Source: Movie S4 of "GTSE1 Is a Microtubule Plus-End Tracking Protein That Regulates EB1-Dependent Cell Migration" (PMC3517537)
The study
The authors film fluorescently tagged GTSE1, a protein previously seen by antibody staining on interphase microtubule networks, in living cultured cells. They ask how it relates to microtubules and to EB1, a protein that binds growing microtubule ends, and test its role in cell migration.

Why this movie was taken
It is the EB1-depletion half of a pair; the other movie shows the same cell line after control siRNA. These are human U2OS cells stably expressing GTSE1 with GFP at its C-terminus, from a bacterial artificial chromosome, treated with siRNA against EB1. Single panel, one greyscale channel: brightness reports GTSE1-GFP. Microtubules and DNA are not separately labelled. Live widefield imaging at 37 °C; several cells are in view. The printed clock runs from 0 to 30 s over 31 frames, about 1 s apart. Scale bar 30 µm.

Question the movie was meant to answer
Where is GTSE1-GFP in cells treated with EB1 siRNA, and how, if at all, does its signal move over time?

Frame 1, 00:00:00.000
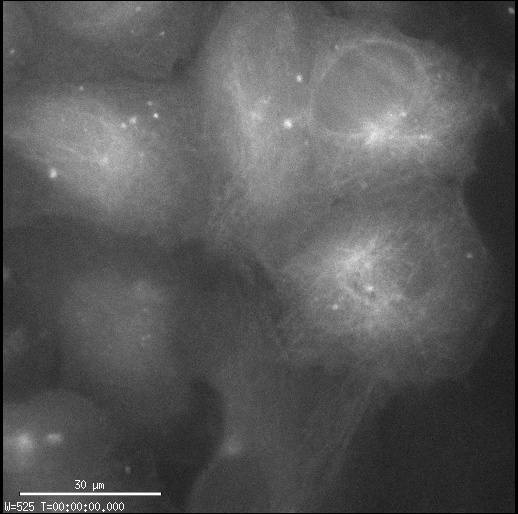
Microtubules in these interphase U2OS cells would normally radiate from an organising centre near the nucleus, with plus ends that grow and shrink toward the periphery. EB1 recognises the newly added tubulin at a growing end and recruits partner proteins there. Single EB1 molecules stay only tens of milliseconds in vitro [PMC6742484], but new ones keep replacing them while the tip stays fresh, so partners, GTSE1 included in HeLa cells [PMC7875487], appear as short comets moving with the growing end, usually outward. Removing EB1 asks whether GTSE1 needs it to reach growing ends, or can also bind along the microtubule wall by itself. Tip tracking should give travelling comets, whereas wall binding should give continuous, mostly stationary filaments.

At the start, GTSE1-GFP is spread through the cytoplasm and also lies along fine fibres, probably microtubules. They are plainest in the two bright right-hand cells, where they converge on a bright area beside the nucleus, probably the centrosomal region, but are already discernible in the elongated cell, the left-hand cell and the dim lower cell. The upper right cell has a slightly dimmer nucleus outlined by a brighter rim, perhaps from microtubules packed around it. I see no clear field of outward-pointing comets, but widefield haze could hide faint ones and a single frame cannot show movement. The scattered round spots are of unknown identity, possibly vesicles or aggregates, and how completely EB1 is depleted in each cell cannot be seen.

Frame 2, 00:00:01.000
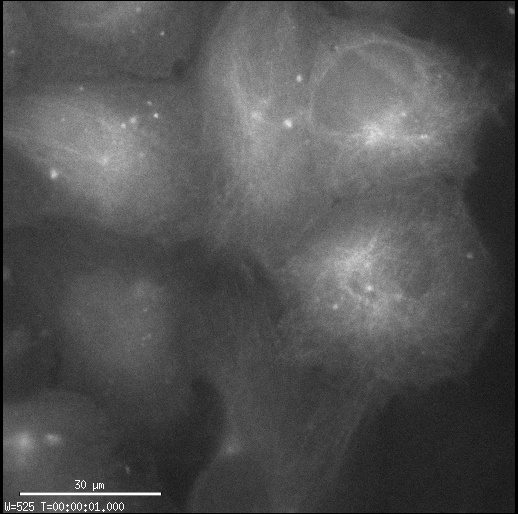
GTSE1-GFP keeps its fibrous distribution over this second, with the same convergence beside the nucleus in the two right-hand cells and the same rim around the upper one's nucleus. The fibres in the elongated cell next to it and in the cell to the left also persist, so labelling of a microtubule-like network is general here and not limited to the brightest cells. Their contrast rises by only a few per cent as diffuse haze, including that outside the cells, dims under illumination; this gives no sign of new GTSE1 binding.

A growing microtubule end would advance only a few tenths of a micrometre in this time, so one interval is a weak test for comets. Persistent fibres fit GTSE1 held along microtubule walls, but they do not show whether individual molecules stay bound or exchange rapidly with the cytoplasmic pool. The larger round spots barely move, unlike vesicles in fast motor-driven transport.

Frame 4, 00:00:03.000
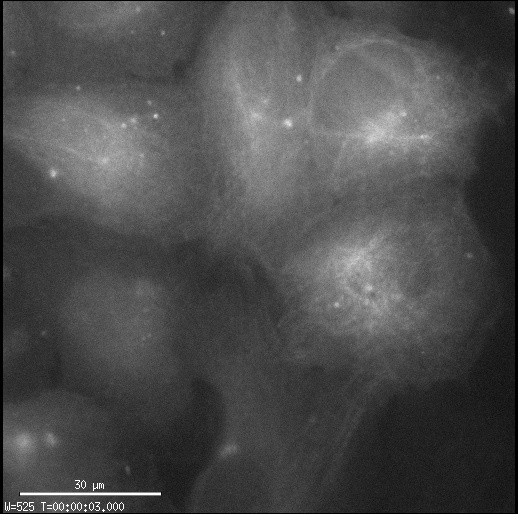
GTSE1-GFP still marks a persistent fibrous network, with no visible stream of comets leaving the perinuclear focus. In the upper right cell, a fibre running from that focus away from the nucleus becomes distinct by 2 s and remains at 3 s. It is roughly 10 µm long and emerges along its whole length within about a second, far too fast for plus-end growth at a few tenths of a micrometre per second. An existing microtubule or bundle has probably shifted sideways or into focus. Such continuous labelling favours GTSE1 on the microtubule wall, although faint comets could still be lost in the haze.

Most larger round spots stay nearly in place, but one small spot at the upper edge of the left-hand cell barely moves until 2 s, then shifts about 0.9 µm by 3 s. That is too far for one second of ordinary plus-end growth and suggests a vesicle or particle, but one step cannot separate motor transport from random jostling.

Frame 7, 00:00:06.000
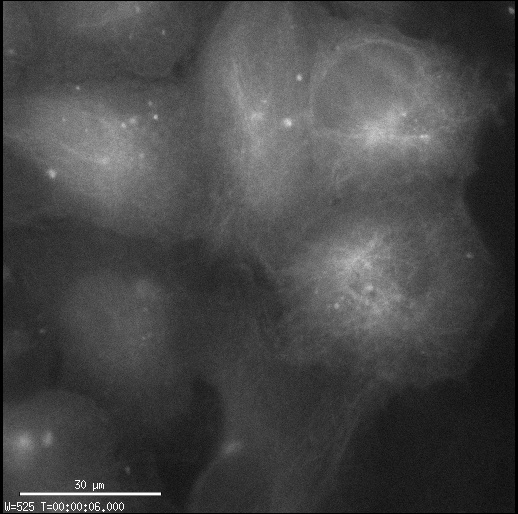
GTSE1-GFP remains held along the fibrous network through these three seconds, and no procession of comets appears. In the upper right cell, the straight fibre running sideways from the perinuclear focus carries two bright points, a little under a micrometre apart, near its far end. Either could pass for a tip comet in one frame, but both stay put. A plus end growing at rates typical of other cells would have advanced roughly half to one micrometre, so these are probably stable enrichments, fibre crossings or attached vesicles rather than growing ends.

The fainter fibre slanting away from the nucleus loses its straight outline, and by 6 s a bent, hook-like segment lies near its outer part. An existing microtubule has possibly been bent by motors or cytoplasmic flow, although a fibre passing through focus or a crossing fibre could produce the same shape. Most round spots stay almost in place. The one at the left-hand cell's upper edge steps about 0.6 µm by 5 s and comes most of the way back by 6 s, so it wanders rather than travelling steadily.

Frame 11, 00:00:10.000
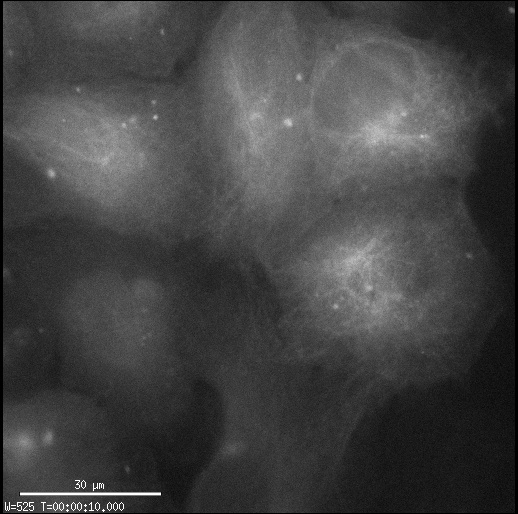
GTSE1-GFP stays along the same fibres for another four seconds, so wall-like labelling persists in these siRNA-treated cells. In the lower right cell, a straight fibre slanting out of the perinuclear focus remains labelled throughout. In the left-hand cell, a gently curved fibre still runs to a bright point that is probably its organising centre. The paired points near the end of the upper right cell's sideways fibre have now stayed put for ten seconds, time for a growing end to cover two to three micrometres, which argues strongly against a comet reading.

The hook-like segment fades within a second or two, and fainter segments come and go in the same place. A fibre passing in and out of focus is therefore at least as likely as bending.

One spot between the two right-hand cells, only a faint blur at earlier times, becomes distinct at 7 s and drifts by about a micrometre by 10 s. That pace overlaps plus-end growth, but a lone round spot could equally be a vesicle, and no outward stream accompanies it.

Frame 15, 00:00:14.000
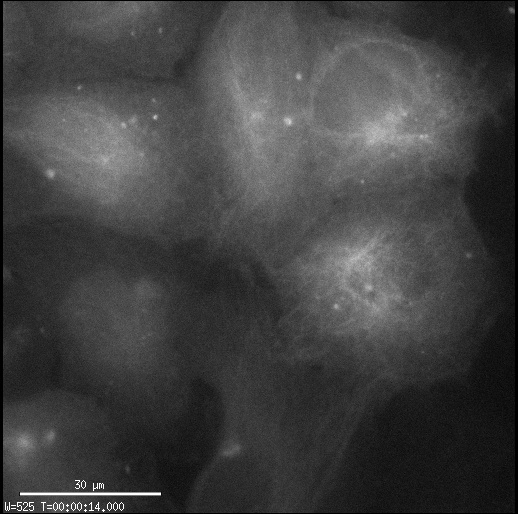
GTSE1-GFP remains on the fibre network for another four seconds, still without outward-moving comets. The lattice at the edge of the lower right cell holds its pattern and contrast, and the long faint fibres along the margin of the dim cell below it persist. GTSE1 therefore probably decorates microtubule walls in dim cells too, and the cells differ mainly in how much protein, thickness or haze lies around the fibres.

The spot between the two right-hand cells drifts slowly and out of focus until 13 s, then sharpens and shifts by roughly a micrometre toward the upper right cell by 14 s. This uneven motion fits a vesicle or particle better than a steadily growing end, although the spot's earlier blur makes the step size uncertain.

The two close points on the upper right cell's sideways fibre keep both their spacing and their place. Neither moves outward, so they are probably fixed GTSE1 accumulations or attached particles rather than growing ends.

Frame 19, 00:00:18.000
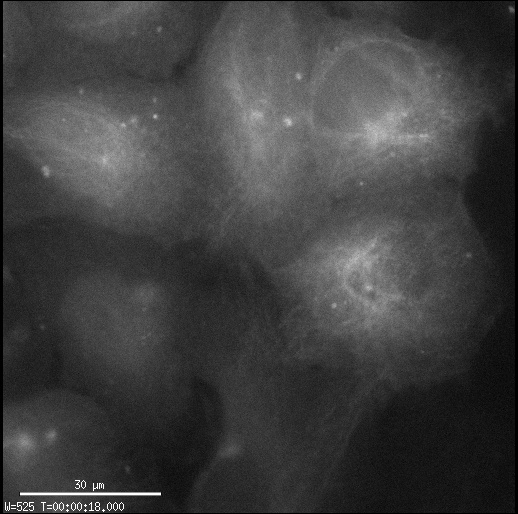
GTSE1-GFP stays along the same fibre networks, and the movement I can follow belongs to isolated round spots rather than an outward stream of comets. In the left-hand cell, a long curved fibre toward its tapered end shows more clearly while others still meet at the probable organising centre. Contrast across the cell as a whole does not rise, so single microtubules have probably shifted into focus, which fits wall labelling. The paired points on the upper right cell's sideways fibre remain in place.

The spot between the two right-hand cells moves about 0.8 µm further toward the upper cell by 15 s, then reverses and drifts back by roughly a micrometre by 18 s. A growing plus end would not back up with its comet, so this is probably a vesicle or particle. At the left-hand cell's upper edge, the small spot that stepped earlier moves again, about 0.7 µm between 15 and 16 s, but in a different direction. Such changes of heading look more like random jostling than a directed run. The large spot on that cell's lower edge shifts about 0.8 µm along the margin from 16 s to 18 s.

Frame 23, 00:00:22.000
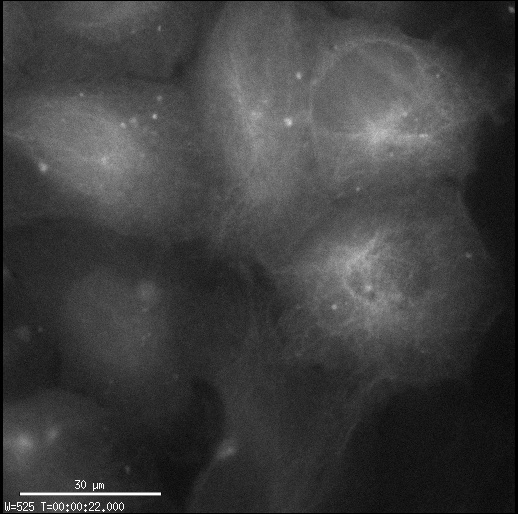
GTSE1-GFP continues to label continuous fibres through another four seconds, again without an outward stream of comets, as wall binding would predict. The upper right cell's perinuclear focus keeps its star-like outline, in keeping with a microtubule-organising centre. The paired points on its sideways fibre have not advanced, although a typical growing end would have covered roughly a micrometre since 18 s.

The spot between the two right-hand cells stays nearly still until 19 s, moves about 0.8 µm sideways by 20 s, then jumps about 1.7 µm back and toward the lower cell by 21 s and stops. That step is several times faster than usual plus-end growth, and with the earlier reversal it suits an intermittently transported vesicle or particle. The large spot on the left-hand cell's lower edge moves just over a micrometre along the margin by 21 s, then stops. Its pace overlaps plus-end growth, but its large, changing shape points to a vesicle cluster or aggregate.

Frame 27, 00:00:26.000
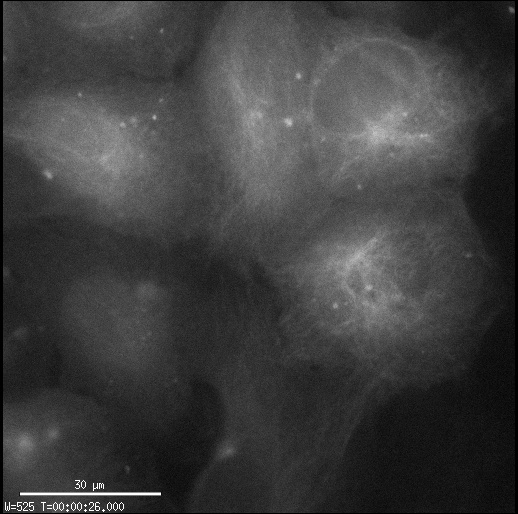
GTSE1-GFP remains on continuous fibres while the movement again belongs to isolated particles, so these siRNA-treated cells still show wall-like labelling without an outward stream of comets. In the upper right cell, a fibre segment slanting from the probable organising centre toward the lower cell becomes clearer by 26 s. It brightens in place, probably by shifting sideways or into focus. The lattice in the lower right cell is essentially unchanged, and the paired points on the sideways fibre stay in place.

The large spot on the left-hand cell's lower edge reverses, returning about 2 µm roughly the way it came by 25 s, with over a micrometre of that between 22 and 23 s, then nearly stalls. A growing end cannot run backward, and this burst is faster than typical growth. The out-and-back run suits intermittent motor transport, though a shifting cell edge could also carry it. The spot between the two right-hand cells drifts only about half a micrometre after its jump, consistent with a pause.

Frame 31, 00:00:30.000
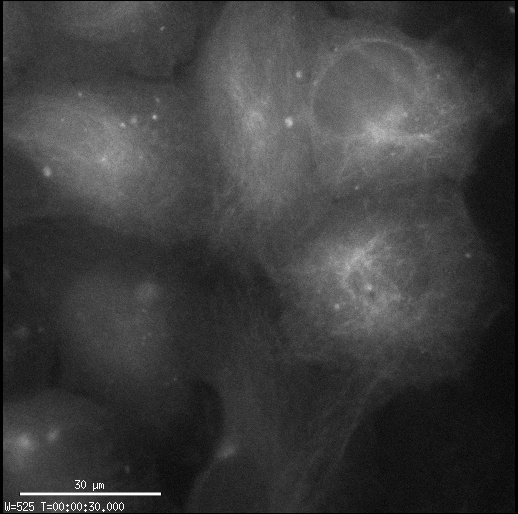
GTSE1-GFP stays along the fibres to the end, so 30 s in these siRNA-treated cells has shown wall-like labelling and no outward stream of comets. From 27 s, a bent fibre running from the upper right cell's organising centre toward the lower cell is visible along its length, and the dim lower cell's marginal fibres are clearer by 30 s, probably through focus or sideways movement. The upper right cell's nuclear rim also appears to continue past the nucleus as a curved fibre, supporting microtubules packed around it. The paired points still have not advanced, and the spot between the right-hand cells drifts only about half a micrometre.

GTSE1 therefore probably has a binding mode on the microtubule wall that tolerates EB1 loss, while tip tracking is absent or too faint to see. In the paired control-siRNA movie, comets crowd the cells and mostly run outward at about 0.3 µm/s, so their absence here most likely follows from EB1 depletion. A measure of that depletion is still needed, as residual EB1 or the related EB3 may remain.

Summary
GTSE1-GFP in these EB1-siRNA-treated U2OS cells divides between a diffuse cytoplasmic pool and fine fibres, probably microtubules radiating from organising centres beside the nuclei. Fibres are visible from 0 s in bright and dim cells alike, and the network persists to 30 s. Haze dims, outside the cells too, and signal within them falls by roughly a tenth, probably bleaching; fibre labelling stays nearly constant, so there is no sign of GTSE1 leaving the fibres. Some fibres appear or fade along their whole length within a second or two (2–3 s), too fast for plus-end growth, so focus or sideways shifts probably explain this.

No outward stream of comets is visible, and the two enrichments on the upper right cell's sideways fibre, present from 0 s, never advance. Isolated particles do move: one between the right-hand cells reverses at 15–18 s and jumps about 1.7 µm between 20 and 21 s. The cells therefore appear to keep GTSE1 on microtubule walls, possibly exchanging with the cytoplasm, while the moving particles are probably vesicles or aggregates.

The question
After EB1 siRNA, GTSE1-GFP is in the cytoplasm and along continuous, largely stationary fibres that look like microtubules (0, 14, 22 and 30 s). I see no coordinated outward movement, only intermittent, sometimes reversing motion of separate spots.

The paired control-siRNA movie is strikingly different: comets crowd its cells and mostly move outward at about 0.3 µm/s. GTSE1 mutated in its "SKIP" motifs, in another of the study's movies, also labels fibres with few moving comets. In other work, parts of GTSE1 bind interphase microtubules [PMC7875487]. Together these favour EB1-dependent tip tracking and wall binding that tolerates EB1 loss. Limits remain: comets up to about a third as bright as the control's could be lost in the haze, filament identity is inferred without a microtubule label, and depletion in each cell is not measured, so residual EB1 or EB3 could act.

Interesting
1. The upper right nucleus is slightly dimmer than most of the surrounding cytoplasm, with a rim that appears to continue into a curved fibre (30 s). GTSE1 may be kept out of the nucleus while microtubules wrap around it; cytoplasm above and below would mask much of the difference in widefield. I am moderately confident of the dimness, less of the wrapping. Confocal imaging with tubulin and lamin labels, plus nuclear-export inhibition, would test this.

2. Neighbouring cells differ in brightness, yet fibres show in dim ones too. GTSE1 levels vary with the cell cycle in other work, so these cells may be at different stages, but cell thickness, focus or clonal variation could explain it. A cell-cycle reporter with volume-corrected intensity would test this. Confidence is low.

3. Spots move in different ways. The large one on the left-hand cell's lower edge runs about 2 µm along the margin from 16 to 21 s and returns by 25 s, which could be motor transport of vesicles, possibly autofluorescent lysosomes. The small one on that cell's upper edge wanders more like a random walk, and many others hardly move. I am fairly sure of the motion, unsure of the cargo. Untagged cells, LysoTracker and nocodazole would help.

